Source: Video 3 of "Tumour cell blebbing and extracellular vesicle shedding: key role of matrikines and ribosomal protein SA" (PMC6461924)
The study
The authors expose cultured human cancer cells, mainly the HT-1080 fibrosarcoma line, to elastin degradation products (EDPs), a mixture of soluble peptides made from purified bovine elastin. They examine what these matrix fragments do to the cells' shape, surface and secretion, and which receptor and signals are involved.

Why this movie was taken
It is part of the basic description of living cells under EDP treatment, following individual cells over time instead of fixing them at one time point. HT-1080 cells are filmed in culture in the presence of EDPs (50 µg/mL in the live-imaging methods). This is a single greyscale phase-contrast view with no fluorescent marker; bright rims around cells can be an optical halo. The paper describes the matching time series as 0–20 min; the frame interval for this movie is not stated, and the frames shown have no clock or scale bar. It is not stated when EDPs were added relative to the first frame.

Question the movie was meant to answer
How do the shape and surface of an HT-1080 cell behave over time in the presence of EDPs?

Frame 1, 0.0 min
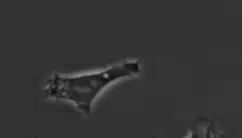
An HT-1080 fibrosarcoma cell is stretched flat between a few anchorage sites, and its shape reflects a balance between adhesion and contraction. In fibroblast-like cells generally, integrins grip the substrate at the corners, actin polymerisation pushes the edge out, and myosin II pulls on the cortex beneath the membrane. Here the edges between corners curve inward, as expected of a contractile margin held at its ends. One long arm reaches away from the body to a blunt, dark tip, and a short pointed corner forms a third anchor.

The cell's surface is not uniform. The long margins are smooth, whereas the end opposite the arm is crowded with small dark and bright irregularities. These could be ruffles, small blebs where membrane lifts off the cortex, retraction remnants or clustered vesicles; one still frame cannot separate them. The bright spot at the base of the arm is probably a vesicle or a small surface protrusion.

Elastin fragments are known from other work to signal through cell-surface receptors, including the elastin-binding protein complex and integrins, so they could alter cortical tension or adhesion. The movie asks whether shape and surface change with EDPs present. As their time of addition is unknown, this spread, polarised state is a starting reference, not necessarily an untreated baseline.

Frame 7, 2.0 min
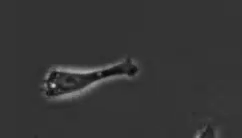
The cell gives up its third anchor and becomes a two-ended spindle. The pointed side corner first shortens and narrows to a thin stub, then is absorbed into a smooth margin by the last frame. This gradual withdrawal followed by loss suggests that myosin-driven tension outlasted weakening integrin adhesions there. The arm also thins while its tip stays nearly in place, rounding up and leaving a fine spike, probably a retraction fibre.

The nucleus-containing body shifts slightly toward the irregular end, which makes that end the probable front and the arm a still-attached tail. The irregularities there rearrange from frame to frame, favouring active ruffles or small blebs over inert retraction remnants. A rounded bright body becomes prominent among them and persists; it could be a bleb or a vesicle.

The neighbouring cell also draws its broad edge into a narrow point, so retraction is not unique to this cell. Without an untreated comparison, it could be ordinary migration rather than an EDP response.

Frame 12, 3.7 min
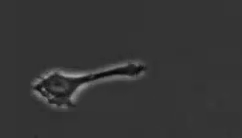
The cell now re-spreads at its broad end, which acts as a leading edge for the moment. Until about 2.7 min the irregular edge mostly rearranges; it then pushes out a pointed tip and, between 3.0 and 3.3 min, a thin scalloped sheet on one flank. Actin-driven protrusion with new adhesions probably produces this flat lamella, though small blebs could contribute to its edge. The nucleus moves forward and becomes a clear oval with probable nucleoli inside, consistent with the cell body advancing and the arm narrowing behind it.

The far end is not simply a passive tail, as I suggested: its side spike is resorbed and its tip extends outward into a ragged point. Protrusion at both ends lengthens the whole cell, so it is stretching more than translocating.

The bright body travels with the front and then shrinks and dims, while staying inside the margin. That fits a vesicle or bleb changing size or focus; release is not seen. The neighbour, already drawn to a point, leaves the field by 2.7 min, so it completes its retraction or moves away. Nothing here separates an EDP effect from spontaneous motility.

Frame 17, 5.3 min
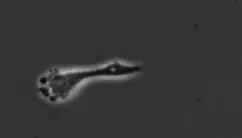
The cell gives up its re-spreading and its broad end switches to blebbing. The thin side sheet draws back between 4.0 and 4.3 min, its corner first condensing into a dark knob, and by 4.3 min rounded, phase-dense bodies already sit at the leading tip. From 4.7 min knobs crowd the margin, forming a scalloped ring by 5.0 min and fewer, more distinct bodies by 5.3 min. Their round shape and rearrangement within 20 seconds favour blebs over ruffles. In other cells, myosin-driven pressure inflates membrane where it detaches from the cortex, and a rebuilt actin cortex pulls it back (PMC3989058).

The cell goes on lengthening as the first knobs form, because the arm's tip keeps advancing until 4.7 min. After that the nuclear outline blurs, the broad end rounds up and both ends pull inward, so that by 5.3 min the cell is almost a fifth shorter. This suggests that contraction now outweighs adhesion. The arm's end also roughens, then swells around a bright, probably vesicular body.

Dark specks appear in the medium from 4.7 min, but no bleb is seen detaching, so they may be debris. Whether EDPs triggered the switch remains open.

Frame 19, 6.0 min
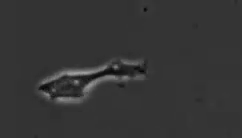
The cell ends its blebbing episode and regains taut, anchored edges. By 5.7 min the separate knobs at the broad end have merged into a dark, irregular cap, and by 6.0 min that end is a point with a straight flank running between two corners. Loss of the knobs within about 40 seconds fits blebs being pulled back as actin and myosin rebuild the cortex beneath them. The straight flank suggests tension between renewed adhesions, so the dominance of contraction I inferred was brief.

The arm's end now becomes the more protrusive one: a faint veil appears beside its tip at 5.7 min, then the tip widens and pushes outward with a ragged edge, probably an actin-driven ruffle. Bright, probably vesicular bodies remain inside the cell.

Dark particles appear in different places in the medium, one of them beside the arm at 6.0 min. They could be shed material, but no detachment is seen and drifting debris is equally possible.

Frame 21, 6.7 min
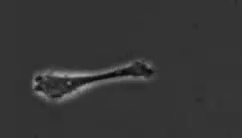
The cell stretches again, pushing outward at both ends while the arm between them thins and straightens. The arm's tip advances steadily and fans into a wedge with a dark, pointed end, consistent with actin-driven protrusion. The broad end still tapers at 6.3 min but by 6.7 min is blunt, with two dark knobs flanking a bright gap. These could be new blebs or folded ruffles; if blebs, the episode I called ended had only paused.

The flank corner nearer the arm softens by 6.3 min and is gone by 6.7 min, leaving a smooth taper, so any adhesion there was short-lived. Probably, tension between the two advancing ends helps pull this margin straight. The swelling along the arm also flattens and its bright body is lost from view by 6.3 min, through movement, focus or collapse; release is not seen.

The dark particle beside the arm vanishes by 6.3 min, as does one far from the cell, which favours drifting debris over shed material.

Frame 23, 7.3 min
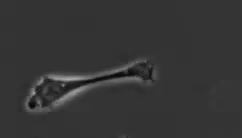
The cell concentrates protrusion at one corner of its broad end, turning that end sideways. The paired knobs are no longer distinct by 7.0 min, when a small dark stub projects from the corner. By 7.3 min a much larger, round, phase-dense body sits there, joined along a scalloped margin. Its shape and appearance within about 20 seconds favour a bleb, supporting a paused rather than finished blebbing episode. Probably, myosin-driven pressure pushes cytoplasm out where the cortex is weak; a folded ruffle is also possible. The body remains attached, so no shedding is seen.

The nucleus-containing region shifts toward the same corner, its probable nuclear outline clearer, while the arm stays thin and taut. The bright, probably vesicular body at the arm's base persists, so it is not one of the transient knobs.

The arm's tip stops advancing: it narrows briefly at 7.0 min, then widens into a fan with a concave end between two points. This suggests protrusion spreading sideways, with new adhesions probably holding the points.

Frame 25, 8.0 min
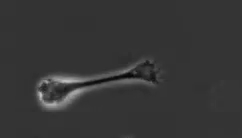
The cell lets go at its broad end and rounds it up, while the arm's end spreads further. The large round body at the corner is smaller and sits at a narrow tip by 7.7 min, then is gone by 8.0 min, when a smooth, curved margin replaces that corner. No free body appears beside the cell, so resorption of a bleb is likelier than shedding, though a 20-second gap could miss detachment.

The broad end pulls back toward the arm, mostly between 7.7 and 8.0 min. Its brighter rim and lost nuclear outline suggest that it thickens as adhesions release and myosin-driven contraction wins locally. A dark, granular patch remains on its outer margin, perhaps small blebs or folded membrane. The bright body at the arm's base is no longer distinct, perhaps hidden by this thickening.

The arm's tip first shows a faint veil, then a wider fan with fine spikes, consistent with actin-driven protrusion. This end is now probably the better anchored, with polarity shifting toward it.

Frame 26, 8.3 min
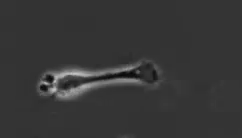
The cell's broad end resumes blebbing while its main body contracts toward the arm. Two round, phase-dense bodies now stand where the outer margin lay at 8.0 min, and the body behind them has drawn back and narrowed into a smooth taper. Their appearance within 20 seconds fits large blebs, probably filled as myosin-driven contraction squeezes cytoplasm through weak cortex. The dark granular patch seen earlier may have been where one began. The rounding I described was thus a brief stage within continued surface activity.

Bright zones separate these bodies from the cell body. They may be halo hiding narrow necks, so neither attachment nor shedding can be judged; pieces left behind by the retreating margin are also possible.

The arm's end holds its position, supporting firmer anchorage there. Its fine spikes are less distinct and a dark band, perhaps a folded ruffle, lines its outer edge. The arm thickens next to this fan, possibly as cytoplasm moves toward it.

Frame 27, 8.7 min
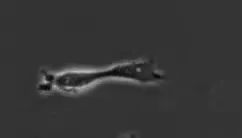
The cell moves volume into its arm's end and becomes an hourglass. The stretch of arm behind the fan, slender at 8.3 min, is now well over half as wide again and merges with the fan, while the narrowest point shifts toward mid-cell. This strengthens the hint of cytoplasm moving that way; contraction of the main body probably drives it, although local actin-driven spreading could also widen the arm. The bright, probably vesicular body there barely moves as the margins spread around it. The fan's dark band condenses into a compact knob at the leading edge, either a folded ruffle or a new bleb.

At the opposite end, the two round bodies lose their shape: one flattens and the other shrinks beside a thin, spike-like extension. They stay in place, so blebs collapsing as their cortex rebuilds is plausible, but ruffles or retraction remnants now fit equally well. Halo still hides any connection, so shedding cannot be judged. Small granules persist along the adjacent flank, consistent with continued surface activity.

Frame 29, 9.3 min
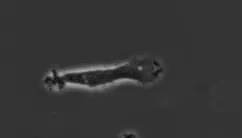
The cell moves its body toward the anchored fan and loses its hourglass waist. The widest part and a pair of bright granules inside it shift fanward, while the vesicle-like body in the fan barely moves. This supports cytoplasm flowing that way, probably driven by contraction behind; the broad end, now tapered, increasingly behaves as a rear.

At that rear, dark folds run continuously from the cell body to the bodies I could not connect before. By 9.0 min they are best read as attached surface structures, not shed pieces. By 9.3 min this end has shortened into a compact cluster of knobs with one stub-like projection. Such rapid remodelling fits blebs or folded membrane gathering as adhesions release and cortex contracts.

The fan rounds into a thin disc, probably a spread lamella. Its knob sits on one flank at 9.0 min, and a new cluster of small dark bodies occupies the tip by 9.3 min, so ruffling or blebbing now occurs at both ends. No detachment is seen.

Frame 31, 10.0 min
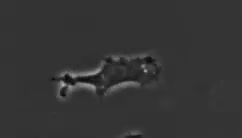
The cell flattens its main body against the substrate and widens it sideways, while its rear narrows to a thin tail. A faint foot pushes out from one flank at 9.7 min and is a denser corner with a fine spike by 10.0 min. The margins either side curve inward, suggesting that actin-driven protrusion built a new adhesion there. The opposite flank bulges only after 9.7 min and carries dark knobs, either ruffles or small blebs. Loss of halo over the widened body and a faint oval, probably the nucleus, fit thinning, so this is re-spreading rather than simple flow of cytoplasm.

The fan's outer edge holds its position as its dark bodies rearrange. The rear pulls in mainly after 9.7 min, leaving a thin spike, probably a retraction fibre, which supports its role as a tail. A dark oval body now lies just outside the earlier rear outline. It may be a bleb or fold on a neck hidden by halo; shedding is possible but not shown.

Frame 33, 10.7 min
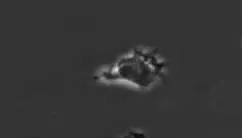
The cell's tail lets go of the substrate in two stages and the cell contracts toward its fan. By 10.3 min the tail's thick, knobbed part has already slid fanward while the thin spike behind it lengthens and its tip holds its place, as a retraction fibre still attached at its end would. By 10.7 min the spike is gone, the tail is a short stub and the cell is about a third shorter. Partial slip followed by recoil within 20 seconds suggests that tension broke the last rear adhesions, with myosin II and elastic recoil pulling the tail in. The flank corner shrinks and is lost over the same period, so the re-spreading I described was brief: the body is now compact and strongly haloed, so probably thicker.

The fan's outer edge holds or advances slightly, confirming firmer anchorage there. Knobs multiply along it by 10.3 min and form a dense, jagged cluster by 10.7 min, fitting blebs driven by contraction, though folded ruffles could contribute.

The oval body beside the tail is gone by 10.3 min; resorption and drifting away are both possible. A second neighbour, which entered the field elsewhere after the first had left, also shows a knobbly edge, so surface activity is not unique to this cell.

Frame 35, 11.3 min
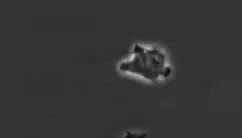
The cell finishes drawing in its tail and gathers into a compact, many-cornered body. The tail's end moves fanward by similar steps before and after 11.0 min while the fan's outer edge stays in place, so the recoil I described has become steadier shortening, probably maintained by myosin II against the anchored fan.

The jagged cluster along the fan reorganises rather than expanding. By 11.0 min two pointed corners bound an inward-curving margin, suggesting tension between adhesions. By 11.3 min one spike has withdrawn and most knobs have given way to a thin, angular edge, as if blebs or folds were drawn back into a rebuilt cortex. Surface activity is now concentrated in a dense wedge at the remaining corner and a new oval body at the opposite one. The oval body appears joined by a narrow neck, so it is probably a bleb, not shed material.

Internal streaks may be membrane folds or tensed cytoskeleton. A distant particle is seen only at 11.0 min, consistent with drifting debris. The neighbouring cell's edge also smooths between two points.

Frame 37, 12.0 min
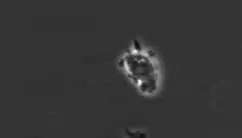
The cell rounds up and blebs around most of its perimeter, losing the two-ended axis I had been following. By 11.7 min the body draws into a compact core with a bright halo, so it is probably thicker. The former wedge and blunt stub remain near their old positions as the body pulls away, suggesting anchored remnants or surface folds. By 12.0 min the stub is reduced to a small knob, while the wedge is longer and reaches slightly outward, so it may be protruding again. Halo hides any necks, and shedding cannot be judged.

On the side where the oval body stood, two large phase-dense lobes appear by 11.7 min and become one broad, blunt bulge by 12.0 min. This fits blebs filled by myosin-driven pressure and then merging as cytoplasm follows, giving the cell a new long axis. Smaller knobs line other margins, so cortical weakness is probably no longer confined to one end. The neighbouring cell also remodels its edge.

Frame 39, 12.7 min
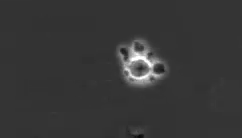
The cell pulls itself into a nearly spherical core and pushes cytoplasm into separate blebs around it. The broad bulge I took for a new long axis is short-lived: it shortens by 12.3 min and is gone from that side by 12.7 min. The wedge shrinks to a small knob by 12.3 min, but by 12.7 min a large lobe stands at that same site, so the site stays active while its shape changes.

The sharpest change comes after 12.3 min. A tight bright ring outlines a much smaller core, consistent with a thick, rounded body, and three large phase-dense lobes stand around it, with smaller knobs between them. Probably, myosin II squeezes the whole cortex after most adhesions have weakened, and pressure escapes at several weak sites. The lobe beside the former bulge may have received some of its cytoplasm.

The lobes keep close to the core, but halo hides their necks, so shedding is not shown. Apoptotic blebbing cannot be excluded yet; whether the cell re-spreads would help distinguish it. The neighbour's visible edge also shrinks.

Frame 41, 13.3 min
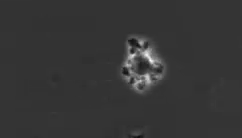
The cell keeps blebbing around its whole perimeter but begins to loosen its spherical core. By 13.0 min the three large lobes have been remodelled: two neighbours give way to one irregular dark mass, by merging or by one being resorbed, and the third is replaced by smaller knobs. New knobs line the previously smoother opposite margin. Turnover within about 20 seconds fits blebs retracting as cortex rebuilds while pressure opens other weak sites.

After 13.0 min the tight bright ring breaks up and the core becomes broader and less regular, suggesting that the body is thinning as cortical contraction eases. A dark bridge now joins the core to the body where the third lobe stood, supporting an attached bleb there; other necks remain hidden.

This loosening weakly favours reversible contraction over apoptosis, but no flat lamella has formed, so re-spreading is not established. A faint dark particle far from the cell at 13.3 min is probably drifting debris; no detachment is seen.

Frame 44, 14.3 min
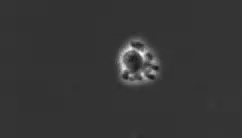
The cell draws its loosened core back into a round body while its blebs keep turning over, so the easing of contraction I inferred did not lead to re-spreading. By 13.7 min a smooth bright rim again borders much of the core. The core elongates slightly at 14.0 min and is round again by 14.3 min, having shifted within 20 seconds toward the flank away from the knob cluster. Probably, myosin II still tenses the cortex while few adhesions oppose it.

Not all surface sites behave alike. Dark bodies persist near two corners, suggesting anchored remnants or repeatedly weak cortex. One becomes a flat row with a projecting spike at 13.7 min, then a compact knob by 14.0 min; this speed suits an attached fold or thin protrusion being withdrawn. Elsewhere knobs are replaced, and by 14.3 min several crowd one side, apparently linked to the core by dark strands.

This turnover suggests an active cortex but does not exclude apoptosis. No shedding is seen. The neighbour's edge largely withdraws from view after 13.7 min.

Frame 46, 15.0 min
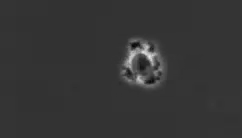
The cell shifts its rounded body back toward the flank where knobs had crowded, while blebs there fill and collapse. By 14.7 min those knobs have become two large phase-dense lobes projecting outward; by 15.0 min they have given way to smaller knobs and a dark mass pressed against the body. This fits cortical pressure filling blebs, followed by actin and myosin rebuilding cortex and drawing them in. Probably, cytoplasm moving toward this weak flank carries the core along, so its earlier shift away was not directed movement.

The core becomes a teardrop at 14.7 min, tapering into a dark cap at one persistent corner, which supports a physical connection there. It is a broader oval by 15.0 min, with its rim open toward the dark mass. Contraction may be easing, but a similar loosening reversed earlier and no lamella has formed.

The two long-lived corner sites still carry dark bodies, consistent with anchorage or recurrent cortical weakness. No shedding is seen, and apoptosis remains unresolved.

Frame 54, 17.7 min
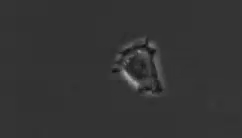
The cell stops blebbing and spreads again, so the rounded state was reversible. The contracted phase continues at first: on the flank that had just drawn its lobes in, two large lobes stand out again at 15.3 min and are small knobs by 15.7 min. Repeated filling of one flank at about 40-second spacing suggests that its cortex stays weak there or is torn again soon after being rebuilt; at 20 seconds per frame the true rhythm could be faster. The core tightens into a bright-rimmed sphere by 15.7 min, and its rim opens and breaks up over the next 40 seconds.

The switch comes by 16.7 min, when most separate knobs have given way to a continuous, ruffled edge and the halo dims, suggesting a thinner body. Probably, cortical tension falls and the cortex reattaches to the membrane, letting actin polymerisation push out flat lamella instead of pressure filling blebs.

By 17.3 min the cell is a polygon with dark corners and a straight flank, consistent with new adhesions under tension. A curved, dark-edged sheet then widens between two corners by 17.7 min, while the opposite margin stays bright and probably thicker, so spreading is uneven.

This recovery argues strongly against the apoptotic blebbing I had left open. No shedding is seen, and an EDP effect cannot be separated from a spontaneous contraction–spreading cycle.

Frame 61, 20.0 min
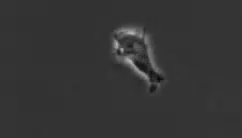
The cell turns its re-spread polygon into a new two-ended shape, with a broad front and a narrow tail. The side corner carrying a dark tab holds until 18.0 min and is gone by 18.3 min, leaving a smooth, bright flank, as if adhesions there gave way under tension. The opposite end then narrows around a dark knob that stays nearly in place, while the broad end extends away from it, first as a dark-edged margin with side spikes, then as a square, multi-cornered sheet at 19.7 min. The probable nucleus shifts toward this end, suggesting that actin protrusion leads and contraction brings the body along. Small bright bodies appear just behind the new margin from 18.3 min, perhaps vesicles formed where ruffles fold back.

By 20.0 min the broad end has lost several corners and its halo is stronger, so the sheet has probably drawn back and thickened. The tail is now a pointed stub with a small dark body beyond it, possibly a retraction remnant or fork; a bright gap leaves shedding unproven.

Over the movie the cell cycles through spreading, blebbing, rounding and recovery. In other work only 0–5% of untreated HT-1080 cells on glass blebbed spontaneously (PMC10778383), so the behaviour is unusual for the line, but one treated cell cannot show that EDPs caused it.

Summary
The HT-1080 cell's shape reflects a balance between adhesion, probably actin-driven protrusion and probably myosin-driven cortical contraction. It begins flat and anchored at three sites, loses one by 2.0 min and becomes a two-ended spindle. Its broad end alternates between spreading and blebbing (from 4.3 min, plain by 5.0 min), while the arm stretches; the cell is longest at 7.3–7.7 min.

From about 8 min anchorage favours the arm's end, which spreads into a fan as cell volume moves toward it (8.7–9.3 min). The opposite end becomes a tail, slips by 10.3 min and recoils by 10.7 min. The cell then rounds and, by 12.7 min, is a compact core surrounded by large blebs. These turn over until about 16.3 min, probably because pressure lifts membrane at weak cortical sites and rebuilt cortex draws it back.

By 16.7–17.7 min the cell re-spreads, and by 20.0 min it has a broad end and narrow tail on a new axis. This recovery argues strongly against apoptosis.

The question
The movie answers the descriptive question for one cell. With EDPs present it repeatedly changes shape and surface: spread (0.0 min), elongated (6.7 min), active at both ends (9.3 min), rounded with large probable blebs (12.7 min) and re-spread (20.0 min). Knobs form, change and disappear within about 20 seconds by the assigned times. One flank shows large lobes at 14.7 min, not at 15.0, again at 15.3 and not at 15.7 min.

It does not itself show that EDPs cause this: it has no untreated cell and the addition time is unknown. The paper's other movies make an effect more likely. Without EDPs, cells carrying a myosin light chain reporter keep their spread outlines for 22 min without large blebs, and one GFP-Hsp90 cell only ruffles its edges for 2 min. With EDPs, a wide phase-contrast field starts with mostly spread cells, and many then round up and bleb; the strongly haloed area rises from about 0.5% to 2.4% of the field over its first 25 frames. GFP-Hsp90 cells with EDPs carry rounded, attached blebs that come and go within tens of seconds, which supports reading the knobs here as blebs. These are different cells, and none of these films is an untreated phase-contrast match. Elsewhere, 0–5% of untreated HT-1080 cells on glass blebbed (PMC10778383), so a spontaneous episode remains possible. Phase contrast cannot always distinguish blebs from ruffles, halo hides their necks, and shedding is not demonstrated.

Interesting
1. The former fan's location carries a large lobe at 12.7 min, lies beside the flank that refills at 14.7 and 15.3 min, and is close to the tail at 20.0 min. A front adhesion may survive rounding and become a rear anchor. Confidence is moderate for location, low for mechanism. Imaging labelled paxillin by TIRF, with an actin marker, would test this.

2. Another corner carries a dark body in every frame from 11.3 to 16.3 min, while knobs elsewhere turn over, and the broad end of the re-spread cell later forms on that side. Retained adhesion or a lastingly weak cortex could mark where the new front emerges. In HT-1080 cells, blebbing favours edges poor in vimentin filaments (PMC10778383), so local vimentin loss is one candidate. Confidence is moderate for recurrence, low for cause. Vimentin, ezrin and myosin II reporters, with blebbistatin, would test this.

3. Two different neighbour edges are seen. One narrows and leaves the field by 2.7 min; another enters elsewhere from about 7.3 min, is knobbly near 10.7 min and withdraws by 14.0 min. A shared stimulus is possible, but so is ordinary migration, and confidence is low because only edges are visible. Filming many cells in phase contrast before and after EDPs or vehicle, with receptor blockade, would test for a coordinated response.

